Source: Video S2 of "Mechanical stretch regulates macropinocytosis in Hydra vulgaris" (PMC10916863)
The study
The authors film macropinocytosis, the engulfing of fluid by actin-rich membrane cups, in the outer (ectodermal) epithelium of the freshwater polyp Hydra vulgaris, and ask whether tissue mechanics affects it.

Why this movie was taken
It tests drugs acting on stretch-activated channels. Head and foot are cut off and the live body column is threaded on a nylon line. The ectoderm expresses LifeAct-GFP (white, labels actin): basal myonemes (muscle-like fibres), apical cell junctions and ring-shaped macropinocytic cups. Part A, two panels: Hydra medium control (left), 50 μM GdCl3, a broad stretch-activated channel blocker (right). Part B, three panels: DMSO vehicle (top left), 200 μM Jedi1 (top right), 200 μM Jedi2 (bottom left); both Jedi drugs activate the channel Piezo1. Confocal maximum projections of 35-100 μm stacks. The clock (hh:mm:ss) is relative to drug addition; part A opens at -00:00:15, part B ends at 01:30:00. Scale bars 20 μm.

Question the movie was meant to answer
Does the number of macropinocytic cups change over time in each condition, and if so how and when?

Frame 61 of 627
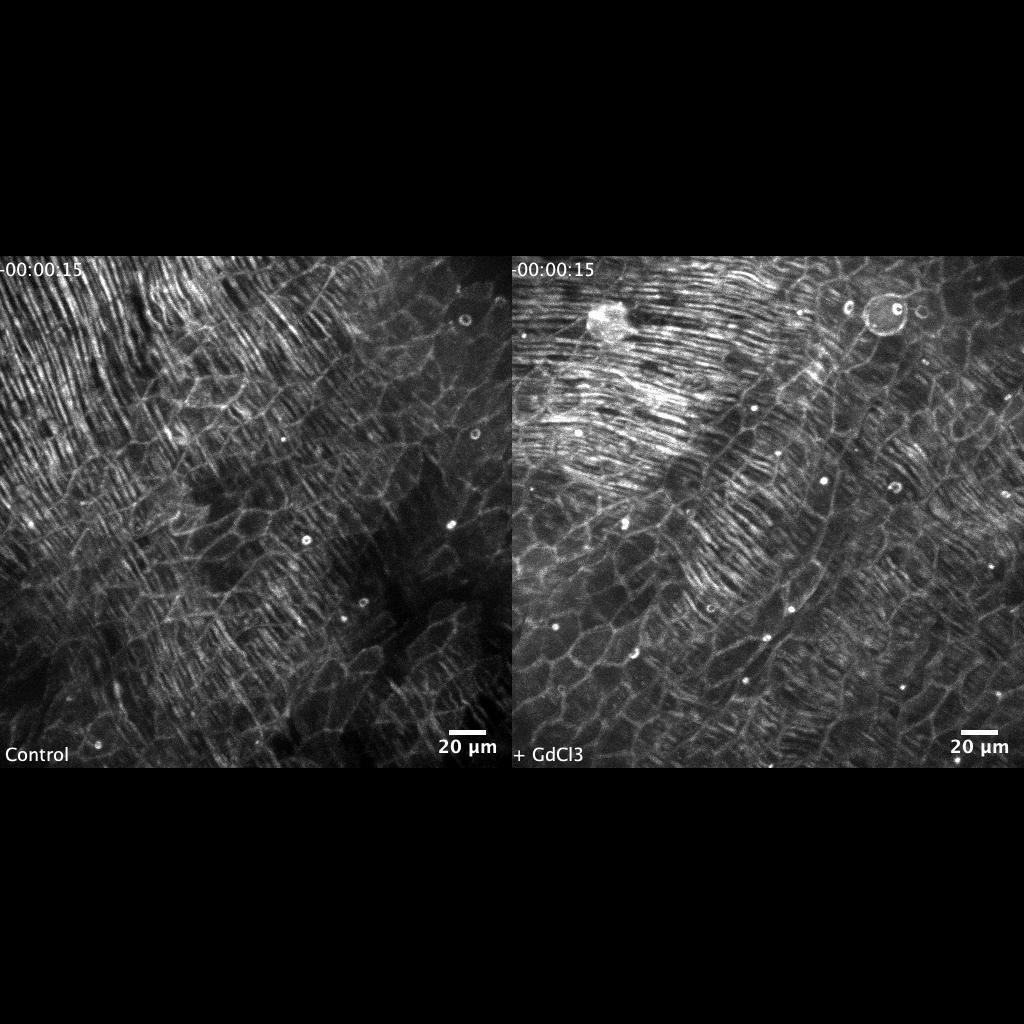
The Hydra ectoderm is a single layer of epitheliomuscular cells, each combining a covering epithelial surface with contractile processes at its base. LifeAct-GFP shows this organisation flattened by projection: polygonal actin belts mark the apical junctions, and the parallel stripes are basal myonemes, which in the ectoderm run along the body axis and shorten the animal. At the apical surface, actin also builds circular cups. In macropinocytosis generally, such a cup's rim extends, closes and seals extracellular fluid into a vesicle, so each ring or compact bright spot is probably a cup at some stage of opening or closing.

The experiment asks whether stretch-activated channels, which typically turn membrane tension into cation entry including calcium, regulate this uptake. Gadolinium should block them broadly; Jedi1 and Jedi2 should activate Piezo1.

Fifteen seconds before drug addition, both tissues are already making cups, so macropinocytosis is running without any drug. The control has roughly ten rings and spots, scattered singly among cells; the tissue about to receive GdCl3 has about twice as many, plus an unusually large ring, over 20 μm across, enclosing a smaller one. That difference cannot be a drug effect, so each tissue must be judged against its own baseline. Continuous junctions and ordered myonemes suggest an intact epithelium.

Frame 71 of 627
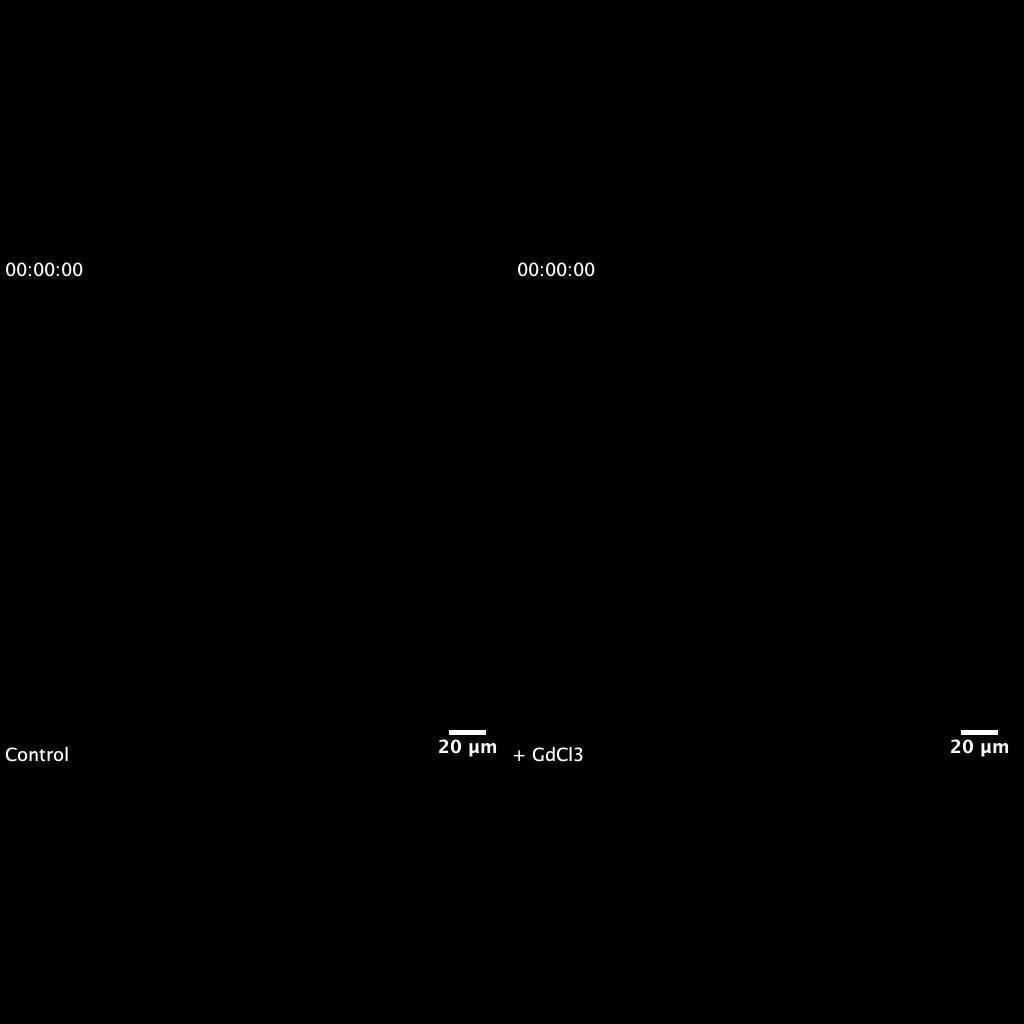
The ectoderm goes unobserved at 00:00:00, the moment of drug addition, so this frame says nothing about its cups. Junctions, myonemes and rings vanish together in the control and GdCl3 tissues, leaving no background signal at all. No cell could dismantle every actin structure within 15 seconds, and a channel blocker could not affect the untreated animal, so this is a recording gap, probably while the solution was changed.

The gap matters for what follows. Adding liquid can itself shear or shift a soft, contractile body column, and the muscle-like epithelial cells may respond by contracting. If the control received a matching addition of medium, which is likely but not shown, it would reveal that handling effect. Gadolinium acts from outside the cell and generally blocks channels within seconds to minutes, so any effect on cup formation could begin early. The pre-addition cups remain each tissue's baseline.

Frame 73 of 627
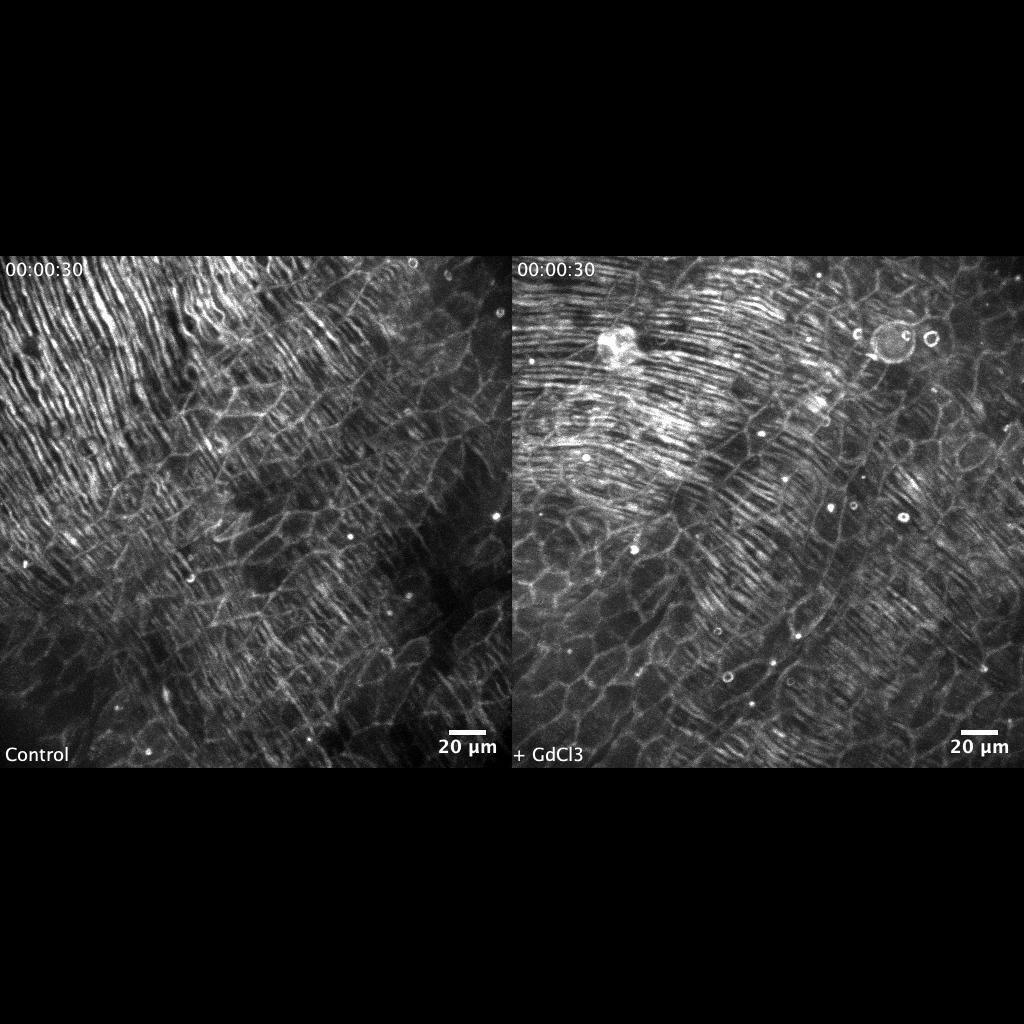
Both epithelia are still making cups 30 seconds after addition, so neither the handling nor GdCl3 has abruptly stopped macropinocytosis. The control carries about a dozen rings and spots and the GdCl3 tissue roughly twenty, close to their baselines. Junctions and myonemes are back and continuous, confirming that the blank was a recording gap, with no sign of gross tissue damage.

This unchanged number does not yet tell us whether gadolinium acts on cup initiation. In other cells, cups often take a minute or more to form and close, so many of these probably began before the drug arrived. If channel block alters how often cups start, the count should shift only as older cups close and new ones replace them.

The giant ring in the GdCl3 tissue persists, still about 23 μm wide with a smaller ring inside. It could be an oversized cup or a rounded, bulging cell; either way, it predates the drug.

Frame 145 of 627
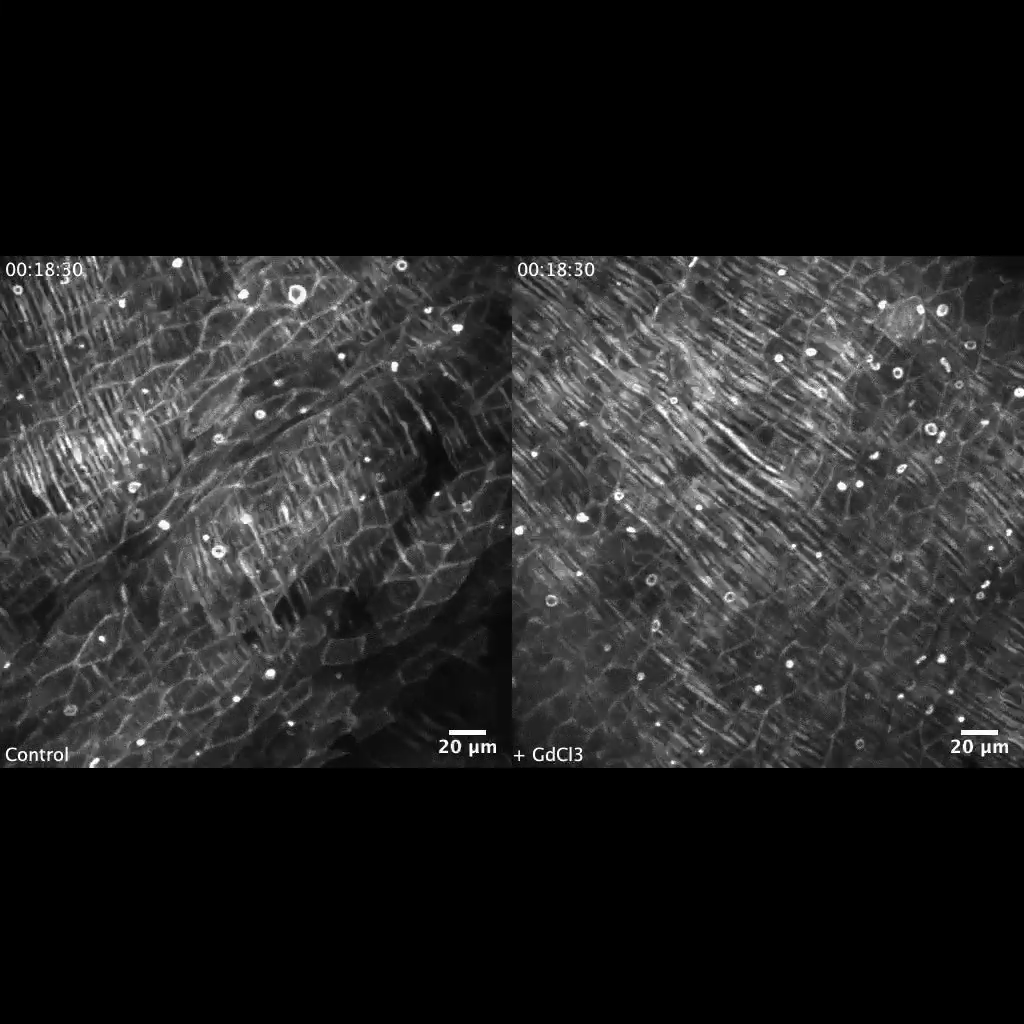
Both epithelia have stepped up macropinocytosis, so the rise does not need channel block. The control now carries roughly 35 rings and spots, about three times its post-addition number, and the GdCl3 tissue around 50, some two and a half times its own. Both stay near baseline for the first six or seven minutes. The GdCl3 cells then edge upward from about 7:30 and the control from about 10:30, but most of the gain in both comes together, after about 13 minutes. An earlier start under gadolinium is therefore a weak hint from one animal each.

The larger standing count could mean more frequent initiation or slower closure. Open rings, up to about 10 μm across, and compact spots coexist, so cups are present at several stages.

The control tissue has also deformed: its cells are elongated across the myonemes, most strongly around 13:30, and a furrow crosses the sheet, suggesting shortening along the fibres. Cutting releases the body cavity's pressure, so falling stretch could be permitting cup formation in both animals, though tension is not measured here. The giant ring persists but fades, behaving unlike a cup that closes within minutes.

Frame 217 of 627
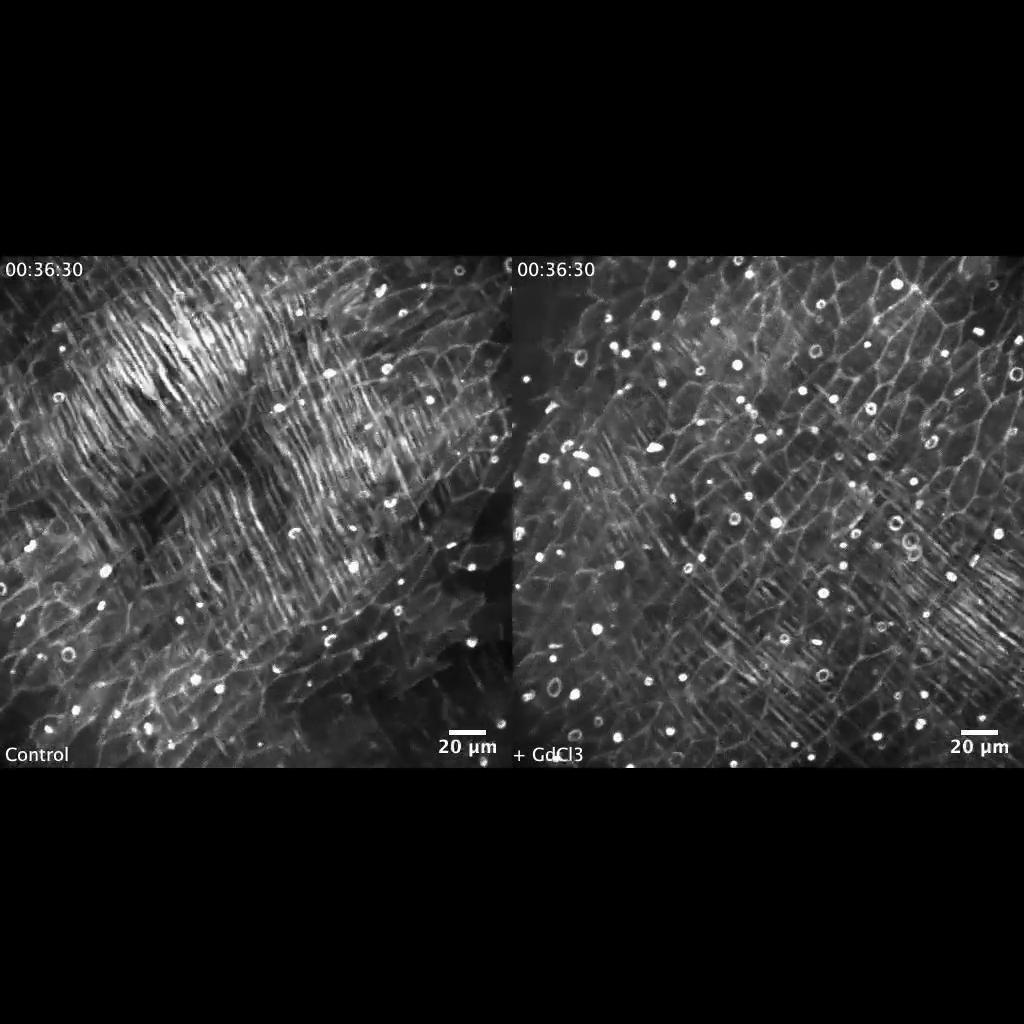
The GdCl3-treated ectoderm keeps raising its macropinocytic activity while the control edges upward, so the two tissues now diverge. The treated cells carry roughly 90 rings and spots, up from about 50, climbing steadily from about 23 minutes; the control has about 50, up from 35. Relative to baseline, both have risen four- to fivefold, so gadolinium's contribution is still uncertain. The treated tissue now shows more apical junctions and fewer myonemes, so a shift in the sampled layer could also reveal extra cups.

Blocking stretch-activated channels clearly does not prevent cup formation, and may remove a brake on it. Slow clearance also contributes: in the treated tissue several compact spots stay on the same cells from 31:00 to 36:30. These are probably closed or stalled cups whose actin disassembles slowly.

The control contracts and relaxes repeatedly. Its cells become strikingly elongated across the myonemes at 29:30 and again at 33:00-33:30, recovering by 30:30 and 34:00, so each pulse lasts about a minute or less. Fewer but prominent rings are visible in the second pulse, so deformation does not abolish cups, though movement out of focus makes that count unreliable.

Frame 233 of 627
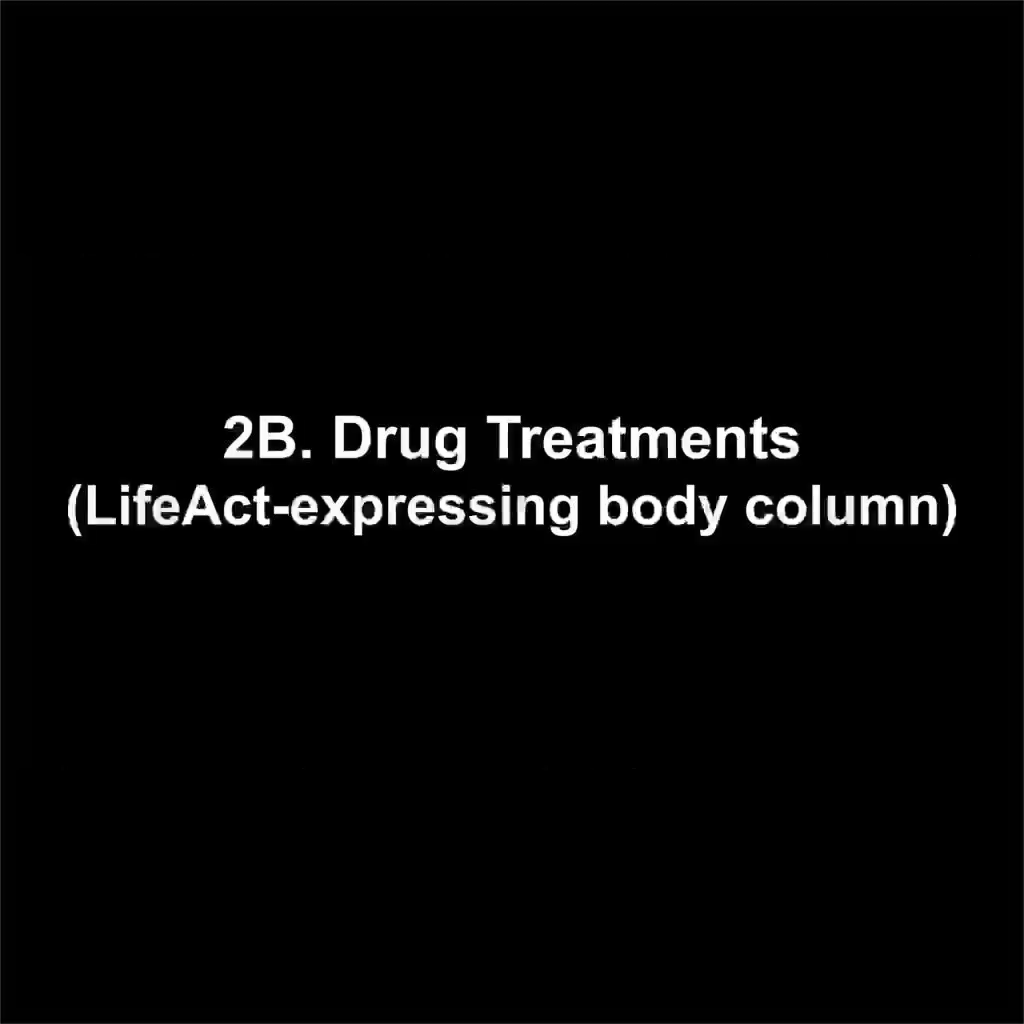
Part A ends with both ectoderms still making many cups. Over the last three and a half minutes the standing number roughly holds, near 85-100 in the GdCl3 tissue and 45-55 in the control. Between 36:30 and 38:30 the control's myonemes barely move, yet most rings and spots disappear while others appear elsewhere. Cups there turn over within a couple of minutes, so the control's count must be kept up by continual initiation. In the GdCl3 tissue, some compact spots outlast this by several minutes, so slower clearance may inflate its standing count alongside any extra initiation.

At 39:30 the control cells are again stretched across the fibre direction, and open rings persist on them. The bright fibres mostly leave the projection, then return with relaxed cells by 40:00. This is probably another brief contraction along the myonemes, like the earlier pulses.

The title card now introduces part B and shows no tissue. Its logic is the reverse: if channel activity restrains cup formation, Piezo1 activation by Jedi1 or Jedi2 should keep cups fewer than in DMSO, where the control predicts a spontaneous rise.

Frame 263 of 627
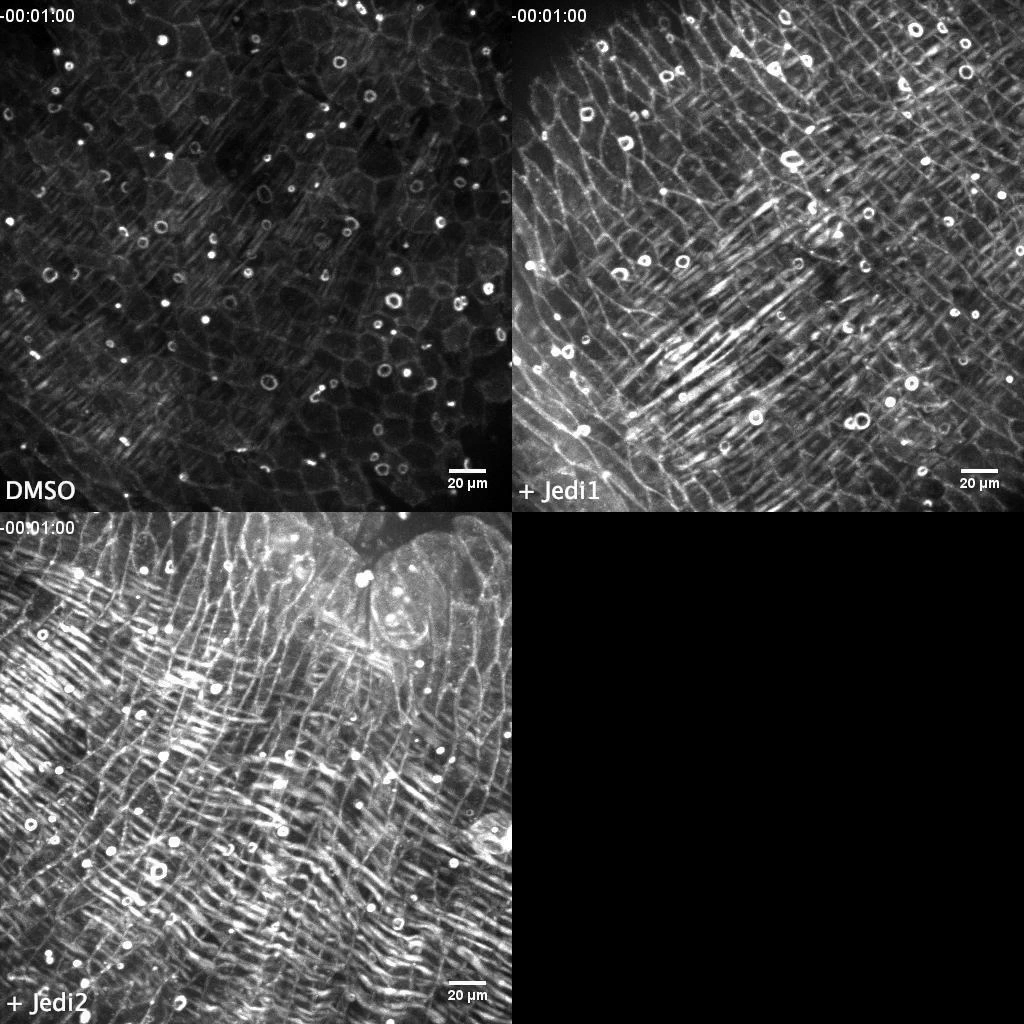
All three ectoderms are already making many macropinocytic cups a minute before addition, so no drug explains this activity. The DMSO tissue carries roughly 75 rings and spots, and the tissues awaiting Jedi1 and Jedi2 about 50-60 each. Cups may be undercounted in the Jedi2 tissue, where bright myonemes share the projection. These baselines are far above part A's ten to twenty, perhaps because these body columns had longer to recover from cutting or differ in tension. The spontaneous rise I predicted for DMSO is therefore less certain: it may have largely happened already. A high baseline does leave room to detect suppression by Piezo1 activation.

The epithelia also start in different mechanical states. DMSO cells are fairly compact polygons over fine myonemes, whereas cells in both Jedi tissues are elongated across thick, prominent fibres, probably because those columns are more contracted. The Jedi2 tissue has rounded bulges at its margin, possibly folding. A later fall in cups must be separated from relaxation or re-stretching.

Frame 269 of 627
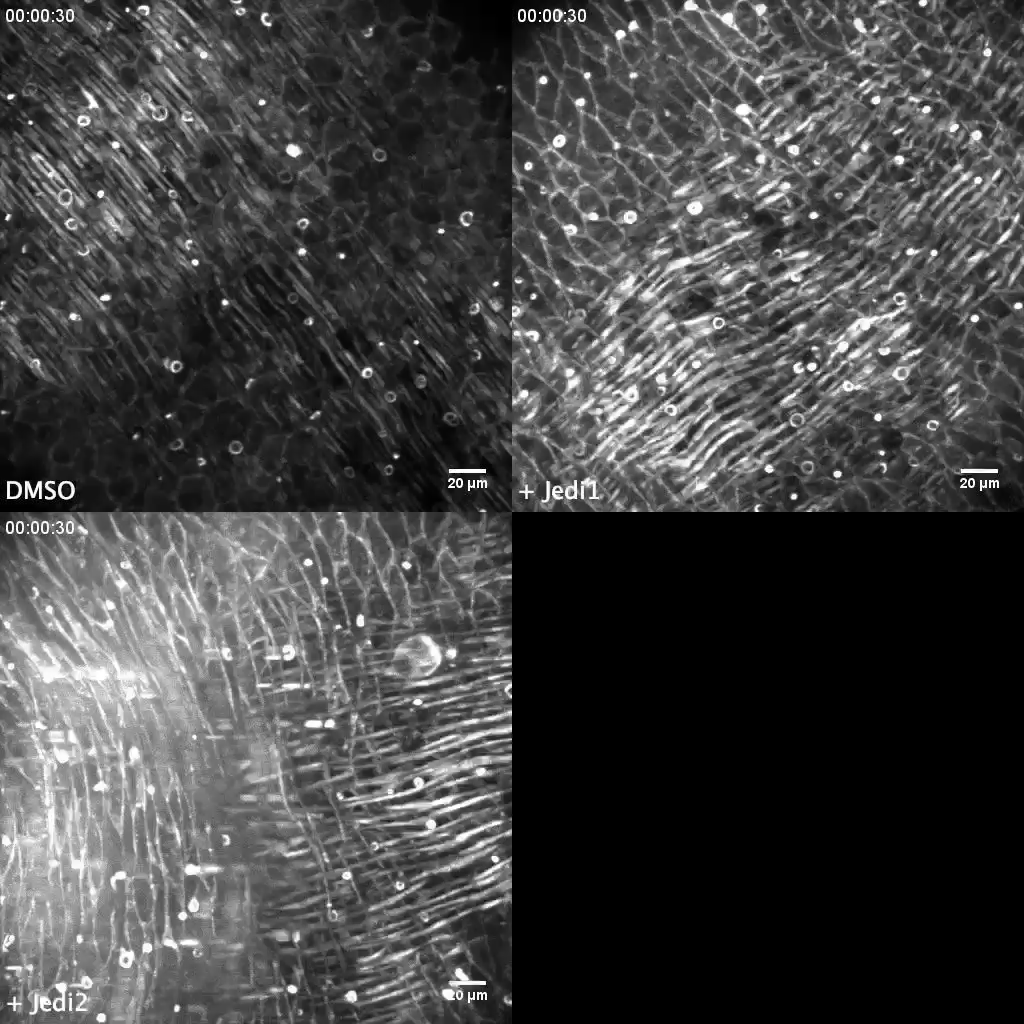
All three ectoderms keep making cups 30 seconds after addition, so neither vehicle nor Jedi drug has abruptly stopped macropinocytosis. The DMSO tissue carries roughly 50-55 rings and spots, down from about 75, while both Jedi tissues remain near 45-55. A drop in the vehicle animal cannot reflect Piezo1 activation. More of its basal myonemes and less of its apical surface now enter the projection, so cups may simply be missed.

The body columns have moved during handling. DMSO myonemes now run nearly at right angles to their earlier direction; fibres cannot rearrange that fast, so the column probably turned or bent, bringing a different patch into view. The Jedi2 column was still moving as its stack was recorded, smearing cups and fibres sideways, and its count is the least reliable. Its cells remain stretched across thick myonemes, suggesting persistent contraction; Jedi1 cells near the former margin look somewhat wider, perhaps from relaxation or a changed viewing angle. Any Piezo1 effect must emerge as cups turn over in the coming minutes.

